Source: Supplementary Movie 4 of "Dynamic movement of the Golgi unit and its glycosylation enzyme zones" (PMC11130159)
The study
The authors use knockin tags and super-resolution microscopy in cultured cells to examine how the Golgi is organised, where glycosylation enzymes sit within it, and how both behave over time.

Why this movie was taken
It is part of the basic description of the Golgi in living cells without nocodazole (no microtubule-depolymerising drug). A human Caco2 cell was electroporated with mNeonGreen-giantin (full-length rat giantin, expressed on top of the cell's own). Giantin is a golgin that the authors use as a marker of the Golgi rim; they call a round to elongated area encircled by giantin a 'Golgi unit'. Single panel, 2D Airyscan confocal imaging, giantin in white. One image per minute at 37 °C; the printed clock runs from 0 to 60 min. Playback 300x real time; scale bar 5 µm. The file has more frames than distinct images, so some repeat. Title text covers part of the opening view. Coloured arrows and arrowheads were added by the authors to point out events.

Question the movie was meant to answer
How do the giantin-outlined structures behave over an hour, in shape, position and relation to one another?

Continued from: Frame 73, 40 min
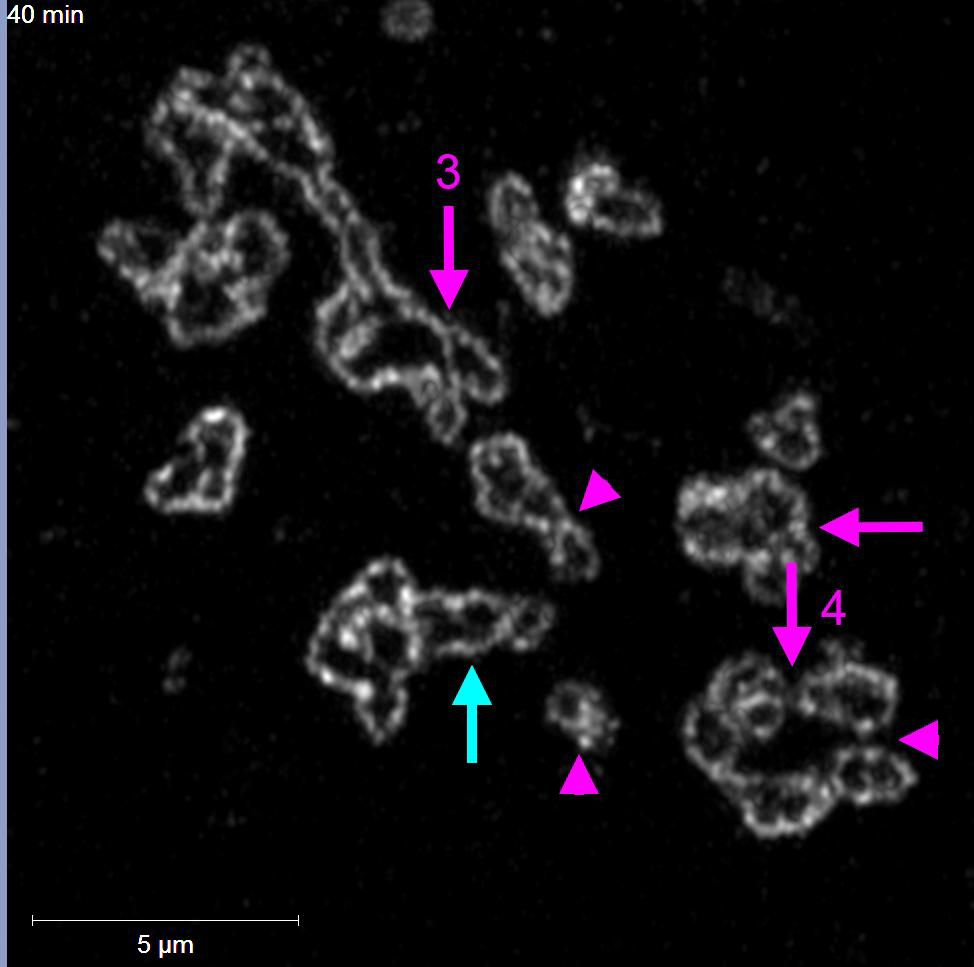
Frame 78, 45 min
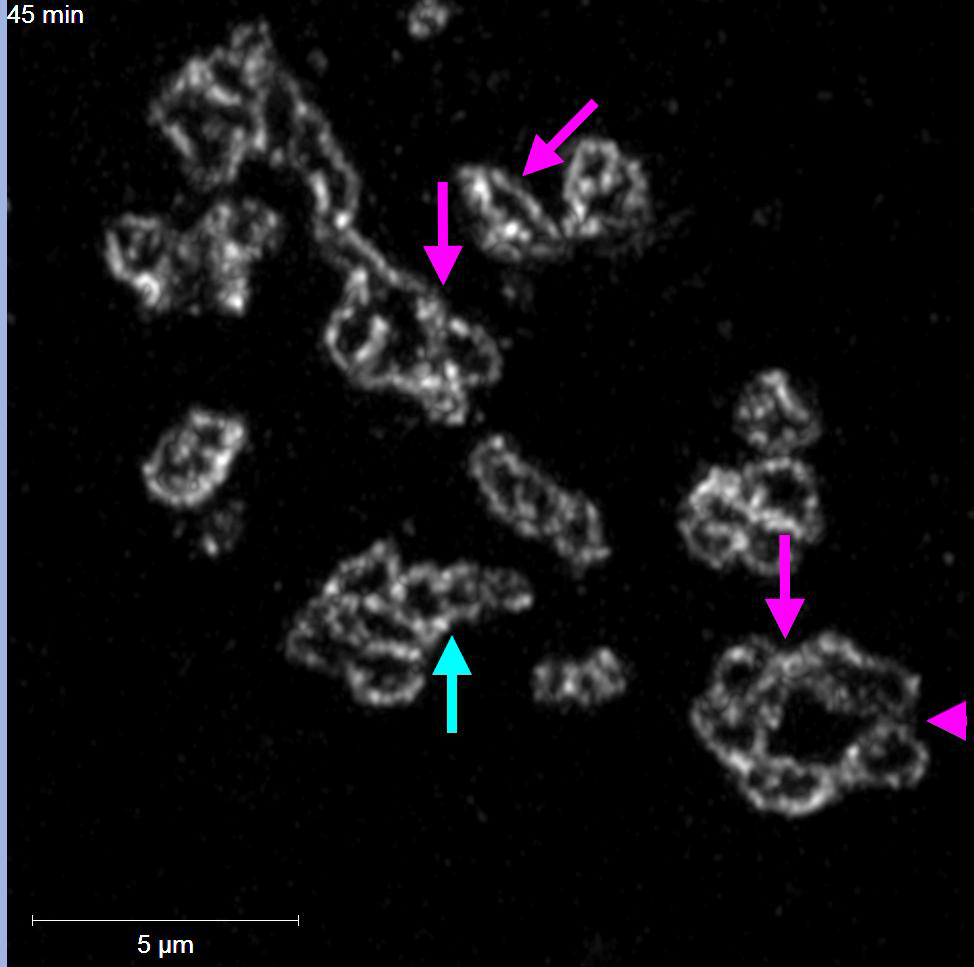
The Golgi is now erasing some internal boundaries as well as making contacts. The figure-of-eight pair pinches at 42–43 min, then becomes an oval with a largely open interior by 45 min, suggesting its earlier separation was reversed. Its freed sister lobe closes a gap of about 0.15 µm and touches it again from 44 min, so detachment too is reversible. The slender unit and the small ring remain attached: their narrow waist broadens from 42 min until they share an elongated outline at 45 min, but giantin still crosses near the junction, so fusion of the two is not shown. In the large cluster, giantin bridges the notch at site 4 and the arms nearly close a ring; at site 3 the partition turns patchy but is not clearly gone.

Two earlier readings weaken. The small shed units reappear as two rings with a gap at 44 min, then touch again, so overlap or tethering fits better than fusion. In the right-hand group, the border between side unit and file stays faint at 41–43 min but is sharp again at 45 min, arguing against complete merger there.

In the lower cluster's arm, marked for separation, cross-lines multiply, consistent with new partitions.

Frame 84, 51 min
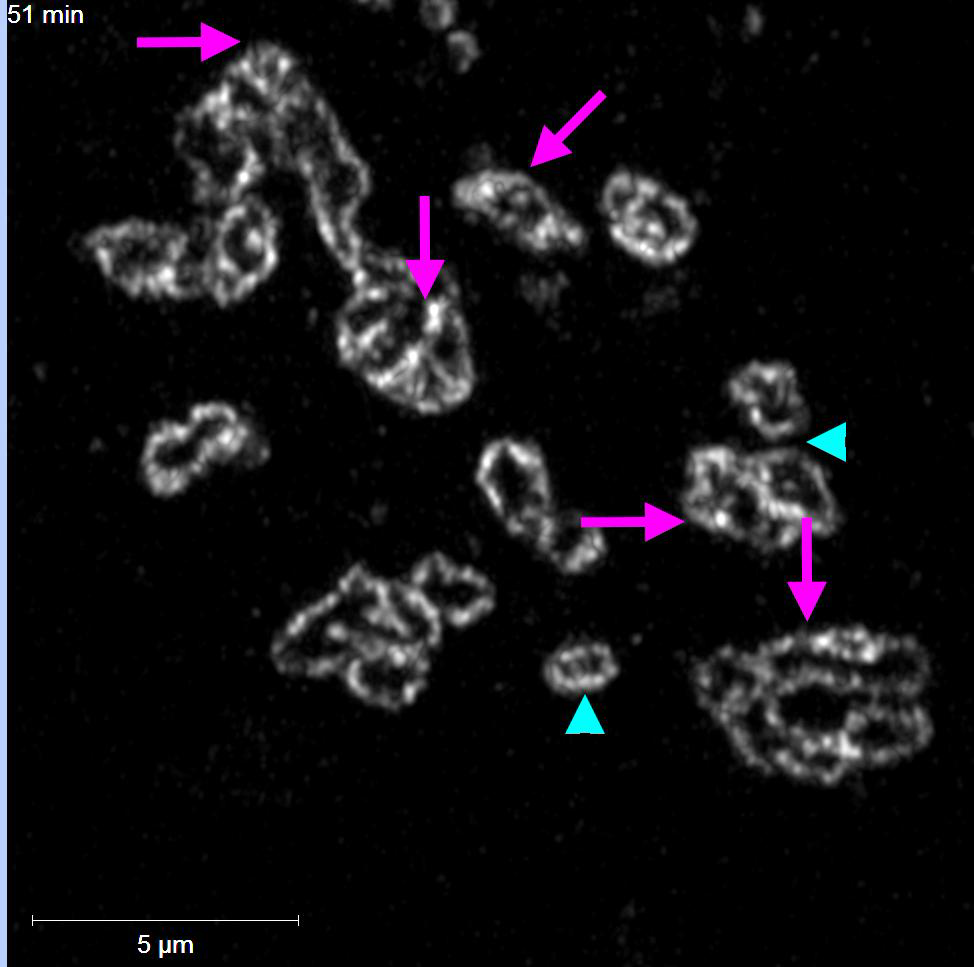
The Golgi is still running both directions at once, and several contacts prove temporary. The freed sister lobe of the original isolated unit touches its partner until 47 min, parts at 48, touches by a thin tip at 50, then lies about 0.4 µm away at 51. The partner pinches into lobes at 48–49 before regaining one elongated rim, so its internal organisation remains unstable. In the right-hand group, the end unit flickers between contact and a narrow gap at a marked detachment site, as weak or intermittent tethering would allow. The slender unit and its ring narrow to a clear waist between two rimmed lobes: attached, not merged.

The lower cluster's arm completes a separation: its tip becomes a closed, rounded giantin rim by 50 min while still touching the cluster.

Conversely, the large cluster's arms touch or nearly touch at their tips from about 47 min, enclosing a narrower space; the notch at site 4 has filled, but a giantin line still bounds the outermost unit. A small ring reaches an oval above the lower cluster at about 48 min. The two small shed units, divided by a bright border at 49 min, share one oval rim about 1.4 µm long at 51 min, through fusion or stacking. At new fusion sites 6 and 7 giantin lines persist, so merger is not yet shown.

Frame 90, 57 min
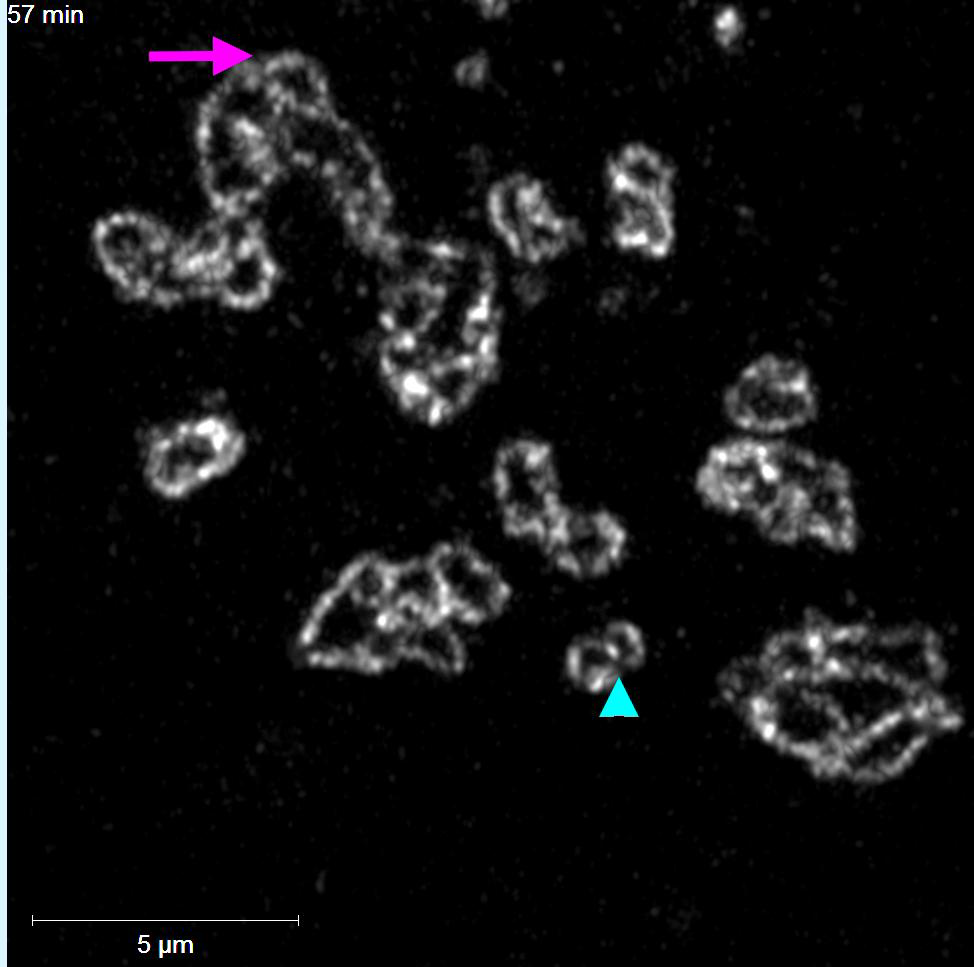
The Golgi is still dividing and merging units without settling into one arrangement. The oval made by the two small shed units beside the lower cluster elongates from 54 min, and by 57 min it is two rounded, giantin-rimmed lobes sharing a border at a pinched waist. If the pair had fused, this is renewed separation; if they only overlapped, they are sliding apart while still attached. The sister lobe of the original isolated unit also becomes hourglass-shaped by 55 min. In the right-hand group, the end unit stands clear by 53 min but drifts back to a narrow gap by 57 min, so separated units stay within reach of renewed tethering.

Fusion is best supported in the large unit at the foot of the upper arch. A deep cleft and bright partition last until about 55 min, then a longer, more open compartment appears within one outline by 56 min, though internal lines remain. The two-lobed unit at the left again becomes an oval, so its waist was reversible. The marked sites in the right-hand group and the large lower-right cluster retain internal lines, leaving complete merger there unproven; tilt could also redraw them.

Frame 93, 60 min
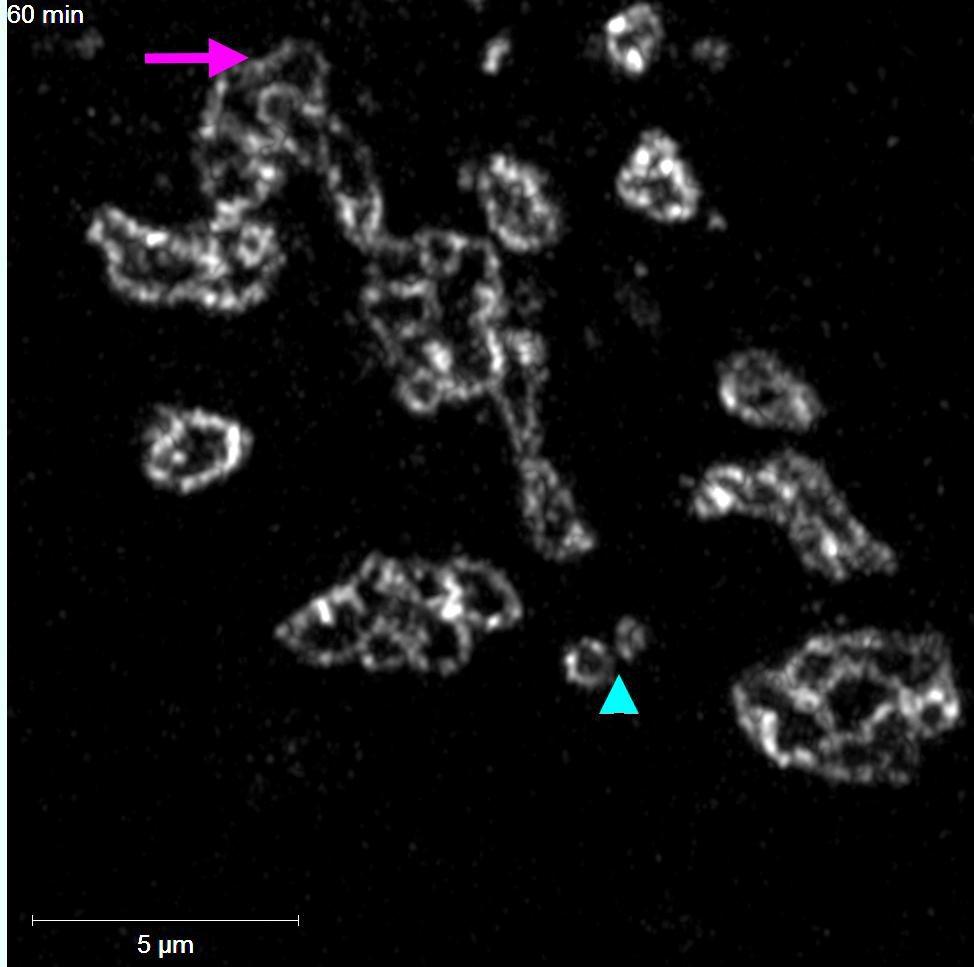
The Golgi ends the hour still exchanging partners. The pair of small shed units beside the lower cluster comes apart: the two lobes barely touch at 58 min and are apart by 59, leaving a clear ring and a smaller, dimmer unit. A thin bridge being cut after re-partitioning would explain this, as would release of a tether between units that had only overlapped; a link outside the section is possible.

The central two-lobed unit draws out from 58 min, and its leading end advances nearly 3 µm to lie along the large unit at the foot of the arch by 59. It stays there at 60, still trailing its other lobe by a narrow neck. Motor pulling followed by tethering is plausible; double borders show attachment rather than fusion.

Lines again cross that large unit, so its earlier fusion reading weakens. The original unit's sister lobe loses its waist without dividing, and the right-hand end unit moves farther from its file. Giantin rims thus persist while shape and connections stay changeable, with attachment and detachment better supported than lumenal fusion.

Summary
The Golgi in this Caco2 cell is a dynamic network of giantin-rimmed units that repeatedly change partners. At 0 min, most units form chains sharing giantin-lined borders. The chains break at thinning junctions at about 3–5, 9, 15 and 18–19 min, releasing closed units. The isolated unit divides into two lobes by 10–11 min and three by about 19 min; its larger lobe detaches by 30–32 min, touches its partners again by 44–45 min, then parts at 48 min.

Other units join. The right-hand group meets the lower cluster at about 5 min and leaves it by 20 min. Its end unit meets a new neighbour at 27–28 min, and the slender unit freed at 9 min joins a small ring by 38 min. Apparent fusions are less secure: the slender unit's internal partition fades over 20–22 min, but its junction with the ring keeps giantin lines. Two small units meet at 37 min, share one rim at 51 min and part by 59 min, while the slender unit attaches to the arch. Rims persist throughout. Intact microtubules, motors and tethers probably drive these movements, but none was imaged.

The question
The movie answers this partly. Giantin-outlined units are not fixed in shape, position or partners: they bend, stretch, round up, travel micrometres, divide and exchange contacts within minutes. Detachment is clear at 5, 9, 15, 30–32 and 59 min, and attachment at 5, 27–28 and 38 min. Separation without immediate detachment is clearest in the isolated unit, from 10–11 min and again from 19 min. Several contacts reverse, as at 20 and 48 min.

Fusion remains uncertain. Partition loss at 20–22 min is the best case, but many marked fusion sites retain internal lines. One optical section can hide links or make overlap resemble joining, and a rim marker cannot show lumenal mixing.

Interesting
1. Partition and breakage may be separate steps with variable delay. The original unit's first partition, clear by 10–11 min, apparently broke around 30 min; the slender unit's waist formed by about 5 min and broke by 9 min. I am moderately confident. Volumetric imaging with a photobleached lumenal enzyme would show when continuity is lost, and perturbing fission factors could test the final cut.

2. Detached units often stay near former partners and touch again, including the right-hand end unit and the original unit's sister lobe. Residual tethers, microtubule-guided return or simple crowding could explain this. The repeated contact is fairly certain, but the cause is not. Acute degradation of GRASPs or golgins, with microtubules co-imaged, would distinguish them.

3. The Golgi goes from a few separate bodies in the section at 0 min to about ten by 24–30 min, then levels off. The rise is fairly certain in this plane; its cause is not. It could reflect ribbon unlinking before mitosis (PMC9263219), light stress, focal drift or added giantin. In HeLa cells, giantin loss lengthened cisternae and sped enzyme diffusion (PMC6732663), so extra giantin might favour separate units. The paper's endogenously tagged golgin84 cell also exchanges partners within minutes, so turnover itself is not peculiar to added giantin. Low-dose volumetric imaging of tagged endogenous giantin with a cell-cycle reporter would test these explanations.

